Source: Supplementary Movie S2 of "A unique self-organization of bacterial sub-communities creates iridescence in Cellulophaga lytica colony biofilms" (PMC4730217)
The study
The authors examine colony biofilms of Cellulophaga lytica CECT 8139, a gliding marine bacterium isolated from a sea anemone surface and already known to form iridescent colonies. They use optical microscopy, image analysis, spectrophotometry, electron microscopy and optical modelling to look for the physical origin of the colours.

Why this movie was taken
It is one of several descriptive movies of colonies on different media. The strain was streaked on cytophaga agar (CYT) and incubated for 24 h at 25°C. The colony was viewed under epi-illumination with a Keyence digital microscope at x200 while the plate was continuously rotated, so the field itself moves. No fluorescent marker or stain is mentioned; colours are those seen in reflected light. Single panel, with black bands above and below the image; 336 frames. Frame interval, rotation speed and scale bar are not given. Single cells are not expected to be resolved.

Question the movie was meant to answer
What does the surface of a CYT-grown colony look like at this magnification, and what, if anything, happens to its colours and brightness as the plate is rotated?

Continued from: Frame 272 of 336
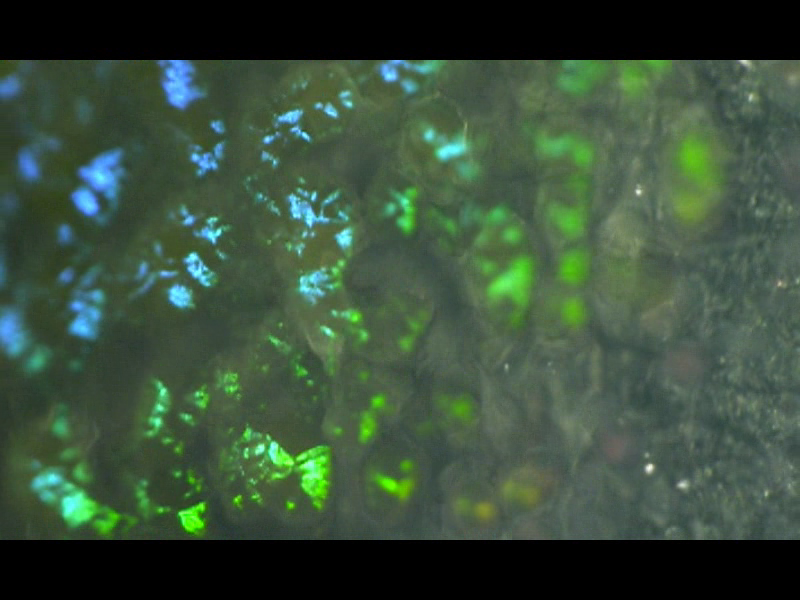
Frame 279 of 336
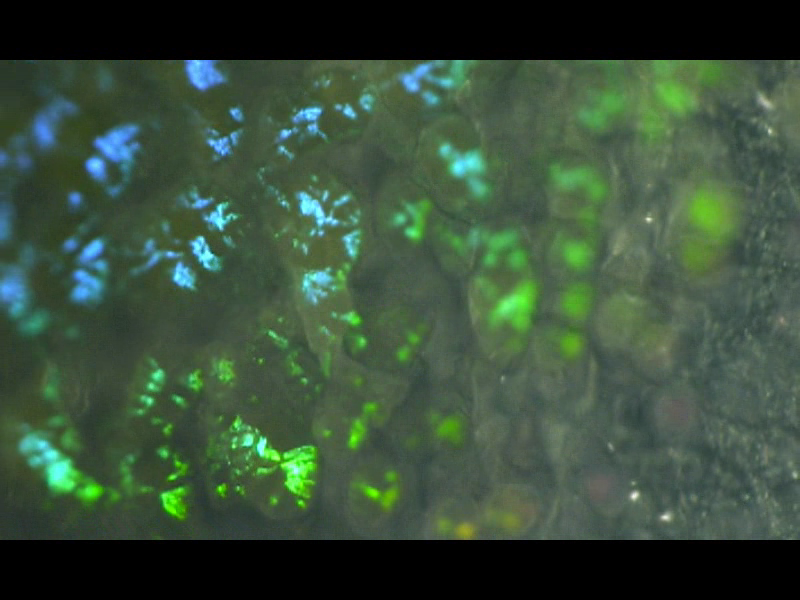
The colony's ordered domains continue their gradual, separate responses through about 6° more of clockwise turn, while the compartments keep their neighbours. Among the blue domains, one compartment's small upper streak strengthens steadily as the larger packs below it dim; nearby, the smaller lobe of a two-part patch weakens while a faint arc appears beside it. The cyan bar noted at frame 272 separates into a short chain of spots. Such trade-offs within single compartments still fit rod packs with different tilts or directions better than gliding, though softer focus may blur some edges.

Hue hardly changes over so small a turn. The arc at the colony's lower flank stays cyan at one end and green at the other, so the contrast within it is probably a local difference in spacing or tilt. Beside the grainy zone, the yellower half of a hazy green domain dims, while the weak yellow-green one persists faintly rather than disappearing.

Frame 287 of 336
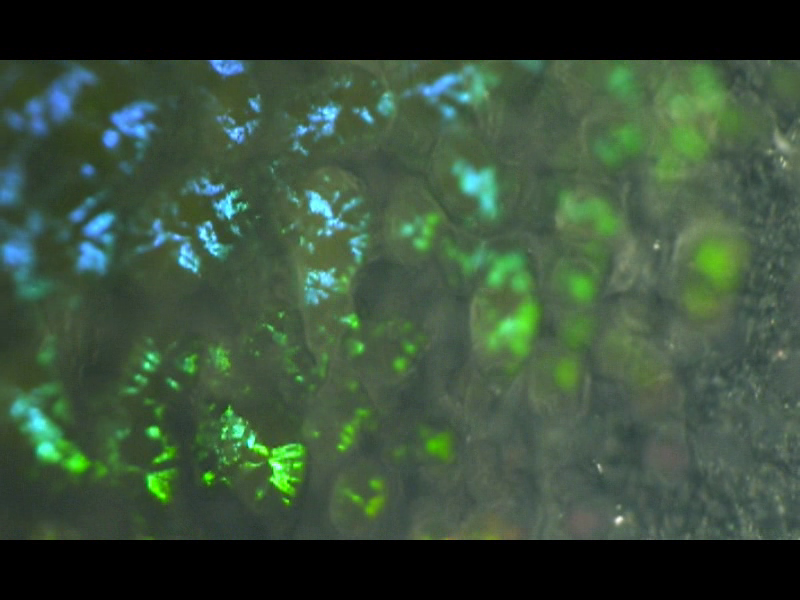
The colony's ordered domains keep responding one by one to another 5° of clockwise turn, and compartments keep their neighbours. At the colony's lower flank, the solid green wedge opens gradually into a fan of separate rays. Among the compartments nearer the long-wavelength side, the column of green spots dims unevenly: its lower two fade, but the spot above them persists and an isolated green domain nearby strengthens. The cyan chain noted at frame 279 merges back into one patch, although softer focus may help join it. Rod packs splayed at slightly different tilts or directions remain a better guess than gliding, because these opposite changes need no cell to move within the film.

Hues hold almost everywhere, including the cyan-green grains beside the fan. So small a turn is therefore enough to change which packs reflect but not, in general, which wavelength they return.

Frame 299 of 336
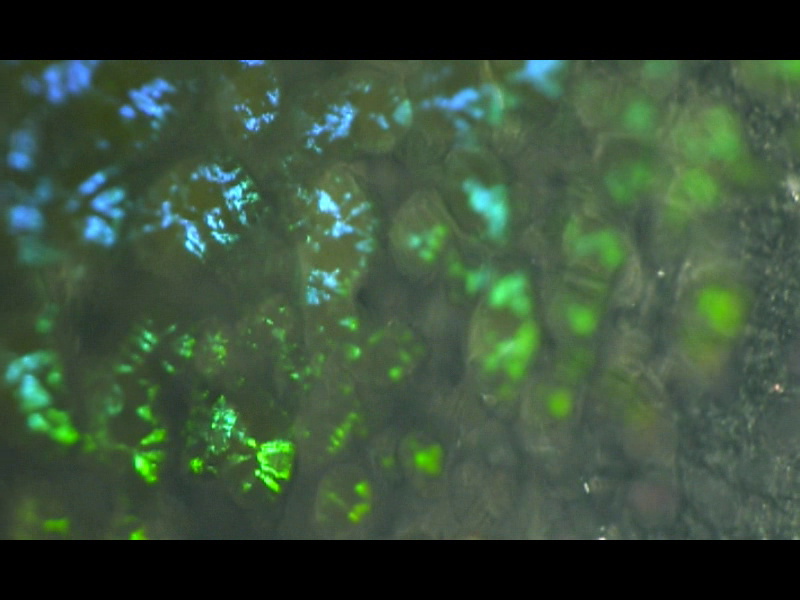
The colony's ordered domains change modestly as the biofilm turns about 5° clockwise, with every followed compartment keeping its neighbours. Near the turning point, the streaks on one blue compartment's upper rim lengthen and join into a more continuous arc around its dull centre, while its lower packs hardly change. In the green column, the middle spot keeps fading but the lowest becomes compact and bright again, so the two probably hold separate rod packs with different tilts or directions. At the lower flank, the green fan's rays draw closer together and the cyan-to-green arc separates into lobes, changes that turning explains without gliding. Crisper outlines probably owe something to focus.

Most domains keep their hue class. The cyan patch between the blue and green compartments looks slightly more turquoise; a change in how its packs meet the light could do this without any change in spacing.

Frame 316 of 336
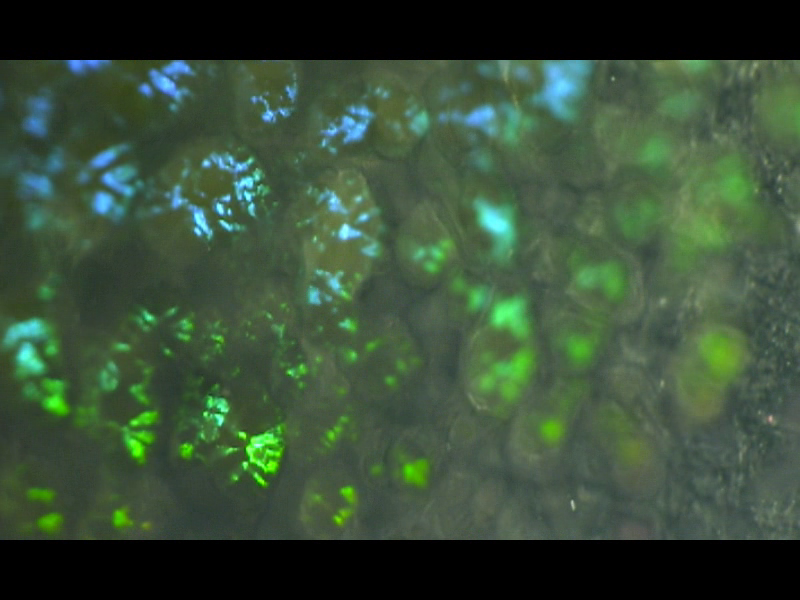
The colony changes little as the biofilm turns about 5° clockwise, and every followed compartment keeps its neighbours. At the lower flank, the green fan's straight rays give way to a branched cluster while the cyan-green grains beside it draw together. The turquoise patch between the blue and green compartments concentrates into a bright cyan head with a greener tail. In the green column, the middle spot dims further and the lowest weakens slightly. The blue compartments barely alter, so their rod packs probably stay within the reflecting condition over this small angle.

Hue classes mostly hold. Toward the grainy zone, a hazy pair of green domains spreads and pales, perhaps partly through defocus.

The grainy, nearly colourless zone swings round with the film, and a green domain now reflects on its far side. That strip is therefore probably thin, disordered or nearly bare of ordered cells, lying between regions that still hold ordered packs.

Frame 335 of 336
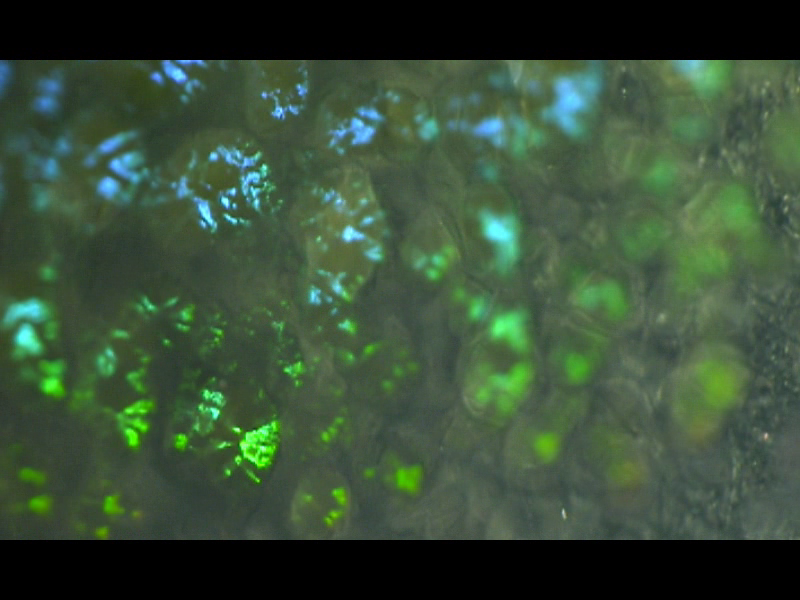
The colony's ordered domains alter only slightly as the biofilm turns a last 3° or so clockwise, and the compartments keep their neighbours. At the lower flank, the green branched cluster fills into a denser, finely grained patch, while the cyan-green grains beside it spread into a longer, greener group. A nearby compartment's green reflection opens around a dull centre. The blue compartments mostly keep their pattern, which fits small brightness changes following a small turn, as expected if rod packs are reorienting rather than gliding.

Hue classes mostly hold. The hazy green domain beside the grainy zone dulls and yellows a little, which defocus or a small change in how its packs meet the light could explain.

Across the movie, the biofilm seems to be a mosaic of domains reflecting selectively with orientation. That favours structural colour over pigment alone. The broad hue order has gone round with the colony and so belongs to it; local spacing, cell width, slope and tilt could each contribute, and their shares remain unresolved.

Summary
The *Cellulophaga lytica* colony behaves as a mosaic of rounded biofilm compartments, each probably holding many small packs of ordered rods with their own direction, tilt and spacing. Each pack reflects strongly only over a limited range of orientations. As the plate turned, packs brightened, split, merged and faded separately, while compartments kept their neighbours (frames 1–335; no time scale given).

By frame 335 the colony has turned almost full circle, about 10–13° short. The bright pattern then matches frame 1 as closely (correlation 0.81) as frame 23 does after a 12° turn (0.79). The changes are therefore largely reversible effects of orientation, not growth or lasting rearrangement. This does not show that cells stand still: in the companion time-lapse of an iridescent CYT zone (Movie S6), aligned cells keep gliding.

The blue-to-orange order went round with the colony at every stage: nearly reversed by frame 160, restored by 335. Position in the colony accounts for about 79% of the hue differences near the turning point; a gradient fixed in the lighting adds less than 1%. The order is therefore built into the film.

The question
The movie answers this largely. The surface of a CYT-grown colony is a patchwork of bright spots, streaks and fans inside rounded compartments, separated by dull material, with hues from blue through green to a few orange or red domains (frames 1, 160, 212).

Brightness within domains clearly depends on orientation: patterns change with the turn and come back at its end (1, 160, 212, 272, 335). Hue is steadier. Many domains keep their class, some shift between neighbouring hues, and the overall order travels with the colony.

This favours structural colour over pigment alone. In the related *Flavobacterium* IR1, only domains whose rods lie across the plane of viewing send light to the detector, and domains are also tilted (PMC7276552); in-plane rod direction is thus a natural reason for turning to switch packs. The movie does not resolve cells or separate spacing from tilt, and shifting focus alters blurred domains. Turning the plate also leaves the height of the light unchanged. In the companion CYT movie where that height was varied (Movie S5), green reflections gave way to blue, so illumination angle can change hue even though this rotation did not reorder it.

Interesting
First, hue is graded across many compartments, and at frame 212 orange domains lie nearest the grainy, nearly colourless zone. Wider cells or spacing near a colony margin would do this: another *C. lytica* strain had mean cell widths of 310 nm in green and 428 nm in red regions (PMC10425352), and green colonies with red edges are common in this group (PMC3531331). I am sure of the grading and unsure of the cause here. Electron microscopy of mapped blue, green and orange regions could measure it.

Second, in the compartment with the green fan, the reflecting sector keeps facing roughly the same direction while the compartment turns a full circle beneath it (1, 65, 149, 266). Paired wedges in the companion movie of an LN-grown colony (Movie S3) likewise stay aligned as the plate turns. Rods laid in circles or fans within a compartment would do this. It is clear in this compartment, less so in others. Confocal imaging of rod direction in single compartments would test it.

Third, compartments hold several separately responding packs divided by dull gaps. Order may nucleate locally and stop at boundaries, or the dull parts may simply be misaligned. I cannot choose between these. Tilting the plate and varying light direction would reveal misaligned packs; growth time-lapse at fixed orientation would show how they form.

